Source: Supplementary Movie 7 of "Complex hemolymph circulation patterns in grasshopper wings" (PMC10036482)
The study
The authors inject green fluorescent, neutrally buoyant polystyrene particles (3 and 6 µm) into the abdomen of live adult American bird grasshoppers (Schistocerca americana), restrain them with modeling clay with the wings spread between glass slides, and film and track the particles in wings and body under a fluorescence microscope.

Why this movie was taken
It shows the body side of the system, the dorsal thorax with all four wings spread, head toward the top. Bright dots are particles; some may be stuck to tissue. The large right panel is the recording. The left inset is a still map, its white box marking the filmed area. Drawn overlays are not signal: pink hearts mark thoracic wing hearts, blue arrows the scutellar branches (labelled return conduits), a grey arrow a site labelled "air sac inflation"; pink lines in the inset mark the dorsal vessel. The pink arrow in the recording is unlabelled but matches the dorsal vessel colour. Printed: recorded at 50 fps, 497 frames, playback 30 fps, 7.11 µm pixels. Scale bar 800 µm (inset 1 mm). No running clock.

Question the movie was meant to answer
How, if at all, do particles and tissues move in the dorsal thorax around the marked structures?

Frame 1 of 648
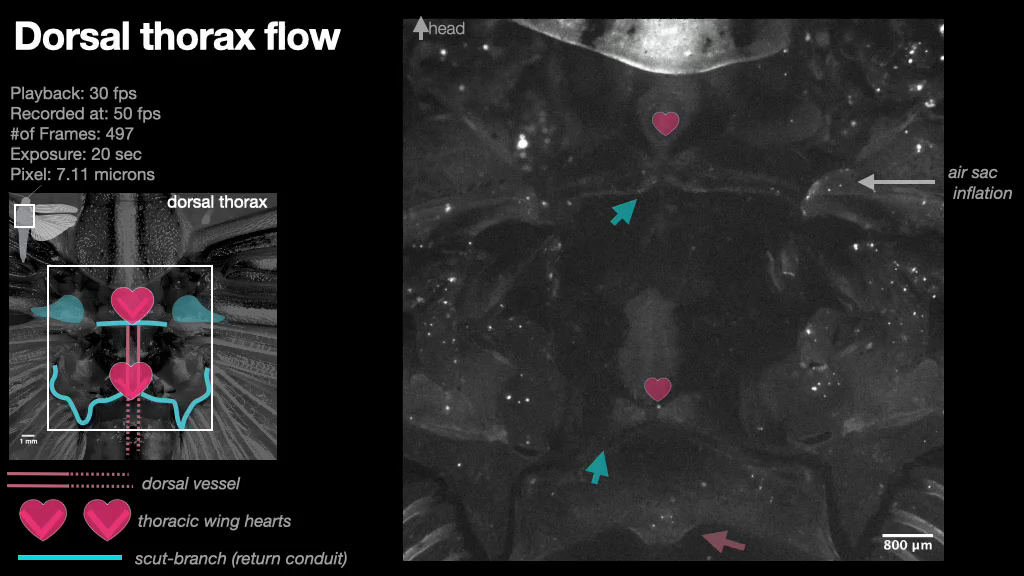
A grasshopper's blood, the hemolymph, bathes its organs in an open body cavity, and several pumps keep it moving. In insects generally, the dorsal vessel drives hemolymph toward the head, while thoracic wing hearts beneath the back plates draw it out of the wings. Hemolymph typically enters wings through leading veins and returns from the trailing side through the scutellar branches. Air sacs of the tracheal system share the same cavity, so their inflation can displace hemolymph as well as move air. The particles act as passive tracers, testing whether flow here is steady, pulsed by the hearts, or pushed by breathing.

Particles injected into the abdomen have already reached the thorax and the wing bases on both sides, so hemolymph has carried them between compartments. They are densest around the wing hinges and sparse along the midline between the two wing hearts. The forward scutellar branch appears as a faint band across the thorax with few distinct particles, and a rounded lobe at one forewing base, the marked air sac site, has particles on its surface and edge. Opaque cuticle or deep flow could hide midline tracers. One frame cannot separate flowing particles from stuck ones, or show the phase of heartbeat or breathing.

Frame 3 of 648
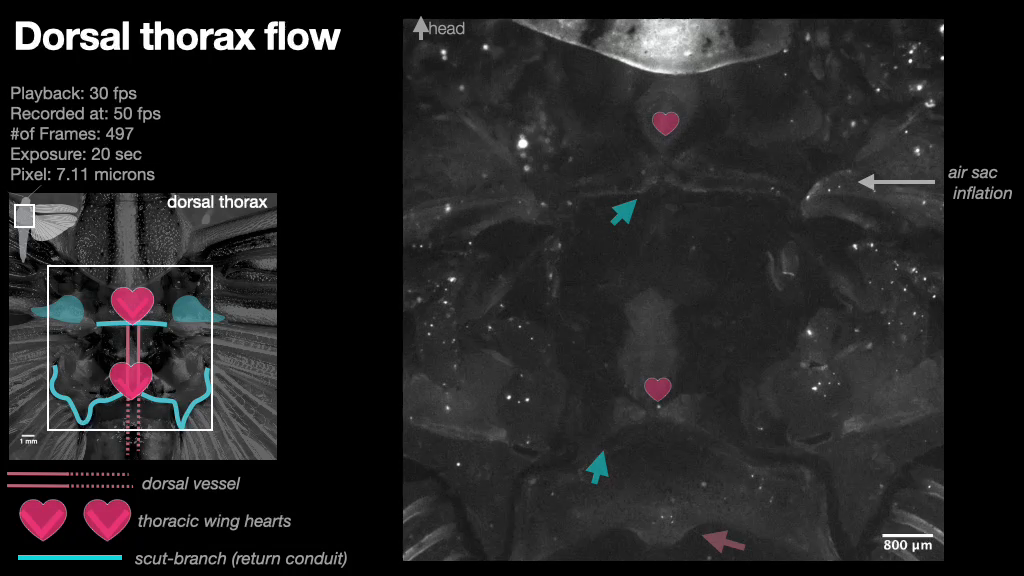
The thorax shows no clear heartbeat, breathing movement or bulk flow over this interval, which is only a few hundredths of a second at the printed rates. The particles around both hindwing bases keep the same arrangement, as do the pair beside the lateral end of the forward scutellar branch. Those on the marked forewing-base lobe also hold their places along an unchanged outline, so its air sac has not visibly inflated.

These particles may be stuck to tissue, or suspended in hemolymph that is nearly still at this phase of the pumping cycle. Wing hearts and breathing muscles probably work over much longer times than this, so the stillness does not argue against pulsed flow. Slight differences in the faint tissue glow near the rear wing heart and the dorsal vessel arrow are too weak, given video compression, to count as contraction.

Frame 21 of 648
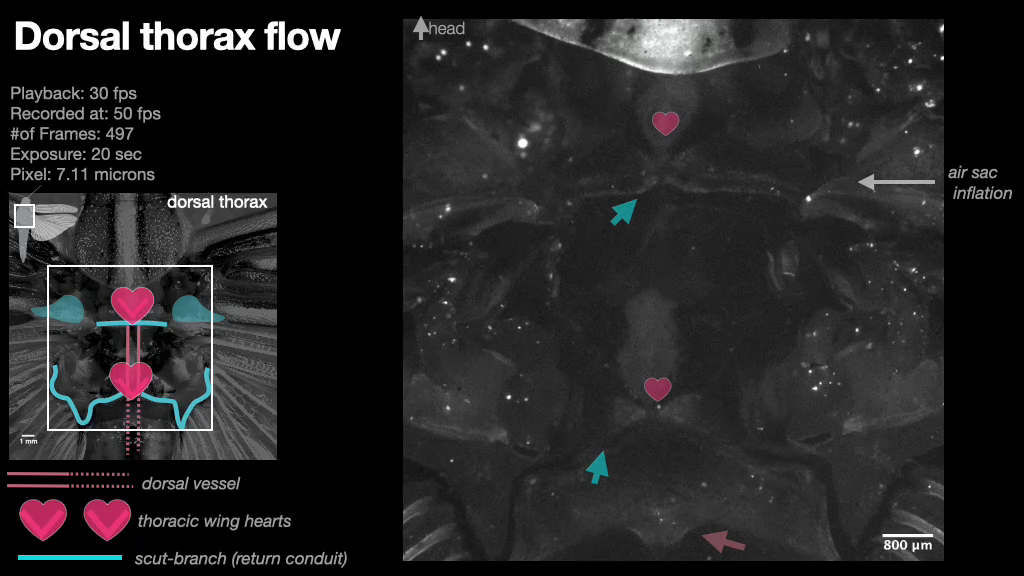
The soft lobe at the marked forewing base sinks, so the pressure holding it out has fallen, probably because the air sac beneath it deflates as part of a breathing movement. Over about 0.36 s its rounded, particle-flecked margin drops by roughly 0.1 mm, fastest in the first half, leaving a lower dome with one bright particle at its midline-facing tip. The particles dim together with the surface, which suggests that tissue carried them or tilted them out of focus, rather than that hemolymph swept each one away.

The matching soft tissue at the opposite forewing base sinks at the same time, so the pressure change is bilateral rather than local to one hinge. Beneath that base, a loose particle moves headward by about a quarter of a millimetre in 0.2 s, the first sign of hemolymph shifting here, perhaps displaced by the emptying sacs. In grasshoppers generally, abdominal pumping ventilates the air sacs and displaces hemolymph, which could link these sites. The forward scutellar branch moves rearward by only about 10 µm. Most hindwing-base particles hold their places, and neither wing heart shows a clear beat.

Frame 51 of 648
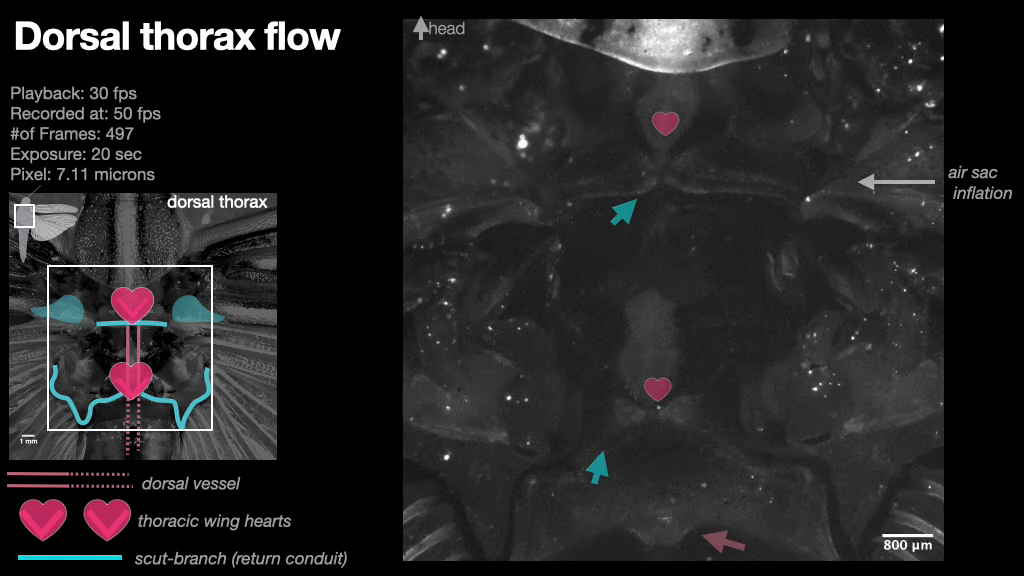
The forewing-base lobes on both sides stay low for about 0.6 s, settling only a little further, so the pressure that held them out has not returned. The air sacs beneath them are probably in a low-volume phase of breathing. The hinge tissue follows gently: the oblique folds in front of the hindwing bases and the forward scutellar branch slide rearward by roughly 10–15 µm, which fits soft membrane retensioning as internal pressure changes, though a small wing-muscle contraction could do the same.

Hemolymph also begins to show itself. At the hindwing base opposite the marked lobe, a small particle slips a few hundred micrometres toward the midline late in the interval, while brighter particles around it do not move, so it is probably suspended in fluid rather than riding on tissue. Near the dorsal vessel arrow, small particles on the midline jostle from side to side beside a fixed spot.

Many hindwing-base particles keep their pattern and are probably stuck. The tissue around the rear wing heart keeps its outline, and no particle can be followed far along either scutellar branch.

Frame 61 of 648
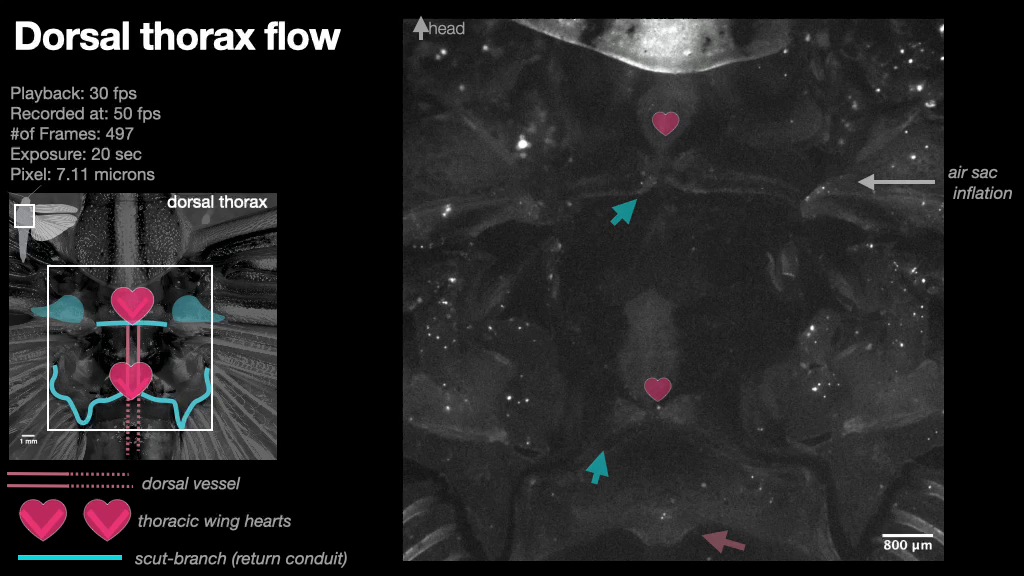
The forewing-base lobe begins to fill out again, so the pressure pushing it outward is rising and the air sac beneath it is probably starting to reinflate. Its margin rises by about 80 µm in 0.2 s as more particles become distinct along the rim, and the lobe at the opposite forewing base rises with it. The forward scutellar branch shifts slightly headward, reversing its earlier drift. This two-sided reversal favours a shared, breathing-related pressure cycle over separate muscle twitches.

A pulse of hemolymph shows at the same time. On the marked forewing base, where the inset draws part of the return conduit, a particle leaves a small cluster and runs about 0.4 mm toward the hinge. Its neighbours advance far less, so it is carried by fluid and not by the tissue. This is the direction expected for hemolymph leaving the wing, driven either by a pump beat or by the rising sac pressure.

A few small particles also become distinct at the branch's midline end, below the front wing heart. They could have arrived with returning hemolymph or come into focus. Neither wing heart shows a clear beat.

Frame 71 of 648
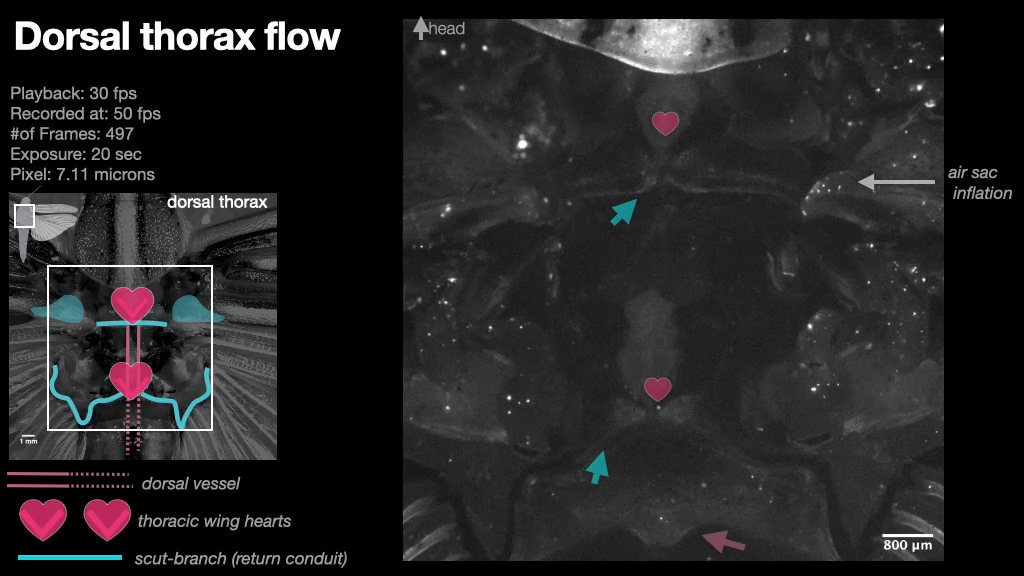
The soft lobe at the forewing base keeps refilling through this 0.2 s, so the pressure beneath it is recovering, probably because its air sac reinflates in the next phase of a breathing cycle. Its margin rises by a further 75 µm or so and has not levelled off, and its speckling of particles reappears together with the surface. That joint return supports the earlier reading that these particles ride on the tissue: freely flowing tracers would be unlikely to come back as a group. The opposite lobe rises with it.

The hemolymph pulse on the marked forewing base has ended. The particle that ran toward the hinge stops and slips back slightly, so the fluid advances in a step with a small recoil rather than in a steady stream.

The few small particles at the midline end of the forward scutellar branch persist, then fade without a traceable path, so arriving hemolymph and a shift in depth remain equally possible. Most hindwing-base particles stay put, and neither wing heart visibly beats.

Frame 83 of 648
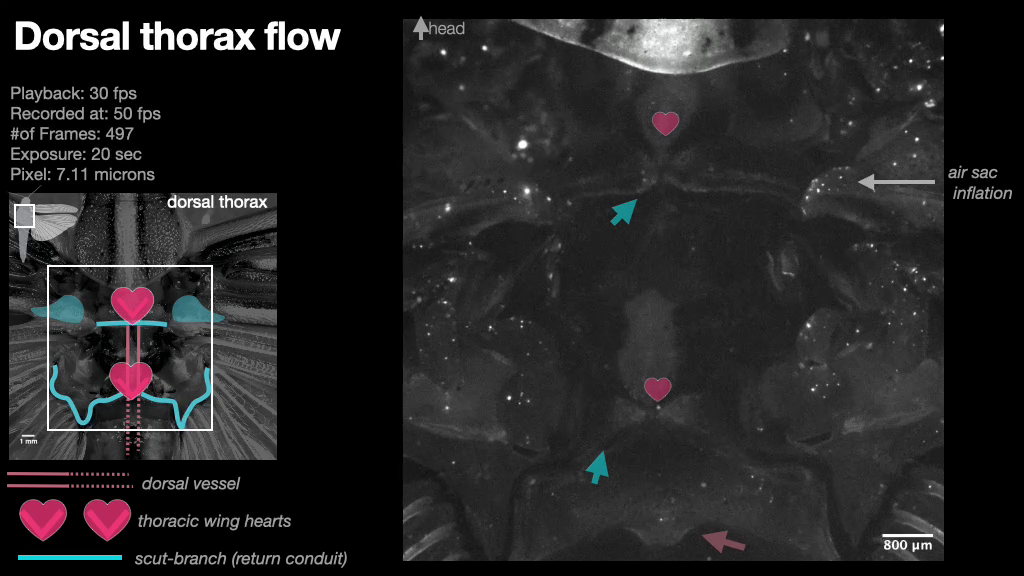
The air sac under the forewing-base lobe is probably still filling, as the lobe's margin rises by another 60 µm over about 0.24 s, only slightly slower than before. Its particles spread over the surface and shift with it, again as if attached. The lobe at the opposite forewing base swells in step, and bright particles come into view on its dome, so they too probably ride on an inflating surface.

The soft tissue at the hindwing base on the marked side bulges toward the midline by about 20 µm during the refill, its rounded outline and edge particles becoming clearer. This supports pressure reaching both fore and hind hinges, although a change in depth could add to it. The forward scutellar branch is carried a little headward, with no measurable change in how sharply its edges stand out.

The particles on the marked forewing base rest near where the last pulse left them, so hemolymph there hardly moves while the sac fills. Filling alone therefore does not drive the return flow steadily. No speck can be followed along the branch, and neither heart visibly beats.

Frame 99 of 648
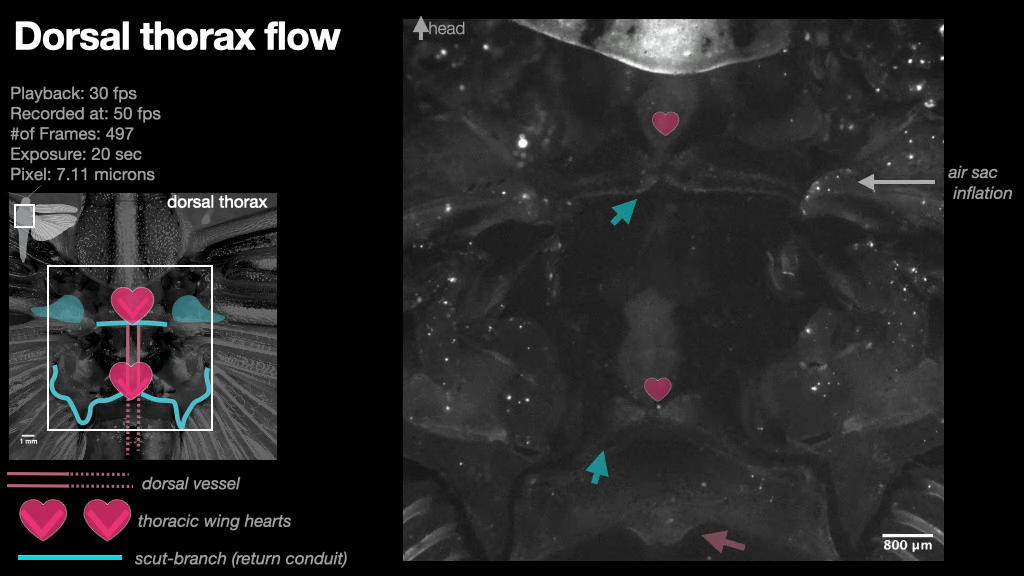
The air sac beneath the forewing-base lobe probably reaches full volume and then starts to empty, with no sustained hold between. The lobe's margin climbs for roughly the first 0.2 s of this 0.32 s interval, to about a quarter of a millimetre above its lowest position, then falls by some 60 µm while its particles crowd toward the midline-facing margin. The opposite lobe peaks and falls at the same time, and the bright particle on its dome begins to dim.

Other soft tissue turns with it. The rounded bulge at the hindwing base on the marked side draws back within a few hundredths of a second, and the forward scutellar branch sits at its most headward position, some 20–25 µm ahead of where it lay when the lobe was low. That shift is small beside the lobe's own movement, so tissue tension can explain it without the branch filling.

The particles on the marked forewing base creep only slightly toward the hinge. Those at the branch's midline end and the one just behind the rear wing heart hold their places, and the tissue ahead of that heart shows no beat.

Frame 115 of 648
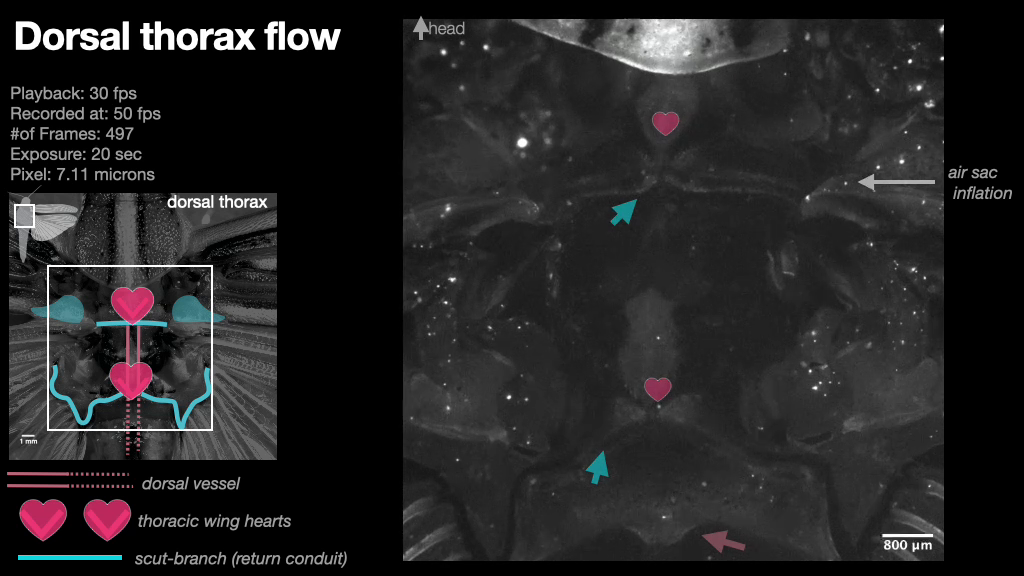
The air sac beneath the forewing-base lobe probably keeps emptying, as the lobe's margin falls by more than 0.1 mm over about 0.32 s. Its surface sinks progressively and its particles dim with it, much as in the first collapse, and the opposite lobe sinks in step. This return to a similar shape supports a repeating, two-sided ventilatory cycle and makes simple hinge tilt less likely as the whole explanation.

Hemolymph moves with it. At the hindwing base opposite the marked lobe, a small particle travels steadily rearward past fixed ones, perhaps because the shrinking sacs make room there. On the marked forewing base a second pulse begins near the end: several particles start together toward the hinge, a little under 1.2 s after the first pulse. This pulse falls during emptying while the first fell during filling, so a separate beat is a better driver than the lobe.

A small particle becomes distinct over the tissue just ahead of the rear wing heart near the end of the interval. Hemolymph may have carried it there, or it may have risen into focus; no path is visible. That tissue keeps its outline.

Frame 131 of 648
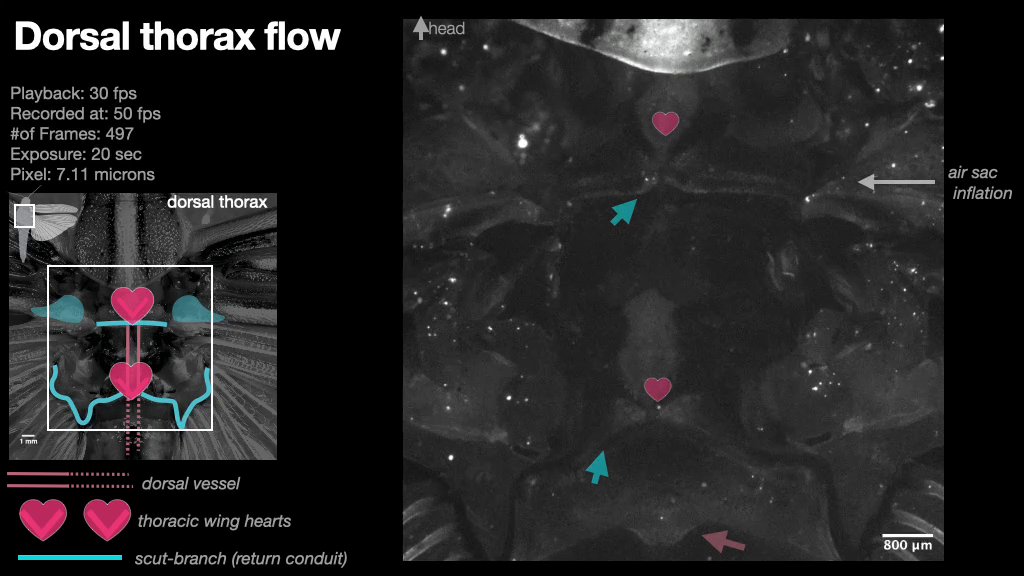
Hemolymph on the marked forewing base completes its second pulse, which fits rhythmic drainage of the wing toward the body. The brightest particle there advances about 0.25 mm toward the hinge in all, a smaller one goes farther, and then both stop. The lobe beside them sinks by only another 50 µm over this 0.32 s and approaches its low position, so tissue movement is too small and in the wrong sense to carry them.

Other sites move too. At the opposite hindwing base the small particle continues rearward, making more than half a millimetre since it set out. Behind that base, where the inset draws the posterior scutellar branch as a return conduit, a particle edges into view, moves slightly headward and slips back.

The particle seen ahead of the rear wing heart is gone within a few hundredths of a second, while the tissue around it keeps its outline. It may be suspended in moving hemolymph, though a brief change in focus remains possible. The small particles at the forward scutellar branch's midline end brighten and shift partway through. Most hindwing-base particles hold still, and neither heart visibly beats.

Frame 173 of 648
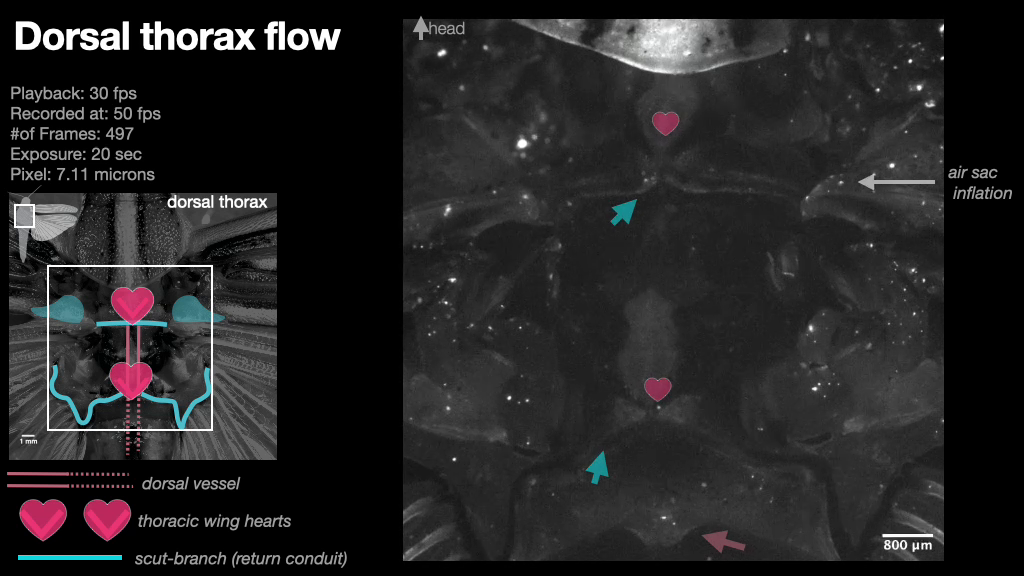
The air sac beneath the forewing-base lobe probably reinflates only partly. Both forewing-base lobes stay low for roughly the first 0.4 s of this 0.84 s interval, then rise smoothly for the rest of it and reach only about half the height gained in the last refill, without yet levelling off. Pause and refill recur in the same order, which strengthens the case for a ventilatory cycle, but this stroke is shallower.

The forward scutellar branch moves slightly headward as the lobes fill, again consistent with mechanical coupling. The hemolymph on the marked forewing base meanwhile stands still: the particles that advanced in the last pulse keep their new places throughout the refill. Pressure from this partial inflation is therefore not enough to drive the return flow, and the pulses probably come from another pump.

Near the dorsal vessel arrow, small particles on the midline keep jostling from side to side while a neighbouring spot stays fixed, so they are probably moved by the vessel or its hemolymph. At the very end, particles at the branch's midline end begin to shift. Neither wing heart's surrounding tissue visibly beats.

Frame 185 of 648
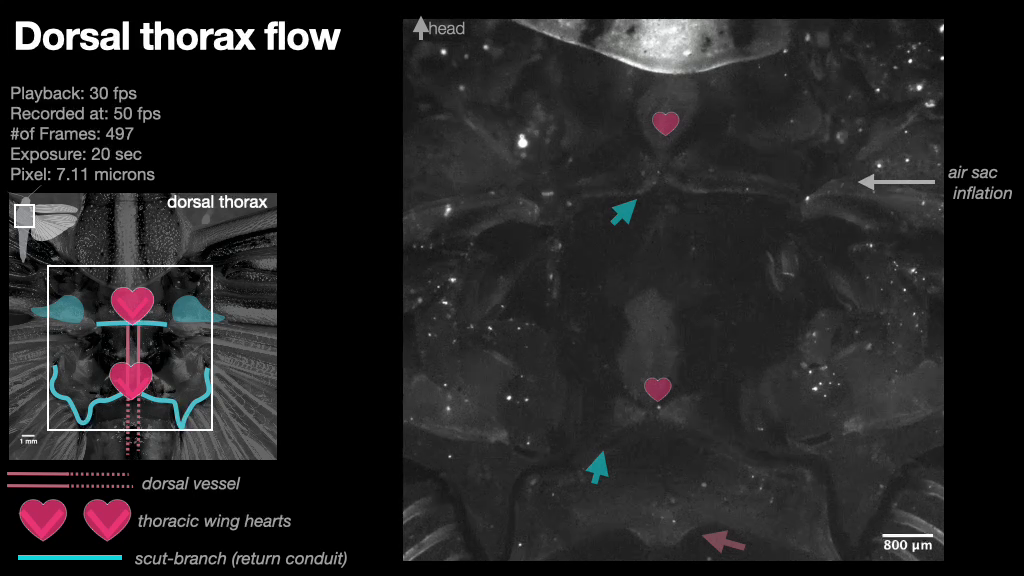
Hemolymph surges toward both wing hearts in a single pulse, the clearest sign so far of return flow. Within this 0.24 s, a particle on the marked forewing base steps about 0.2 mm toward the hinge, and one in the posterior scutellar branch behind the opposite hindwing base runs some 0.2 mm headward. A third, at the midline end of the forward branch, moves nearly 0.3 mm inward and headward, toward the front wing heart. A smaller one on the marked-side half of that branch also shifts toward the midline. Three widely separated conduits moving together, each toward the midline pumps, fit a common beat, following the previous pulse by about 1.3 s.

The air sac beneath the forewing-base lobe probably empties at the same moment, since both lobes sink from their partial refill without a hold. The collapse could add to the pulse, but earlier pulses fell at other phases of the lobe.

One bright particle also appears near the forward branch's lateral end, opposite the marked lobe, and doubles into a short streak there; it may have been delivered by the same pulse. The tissue around neither wing heart visibly beats.

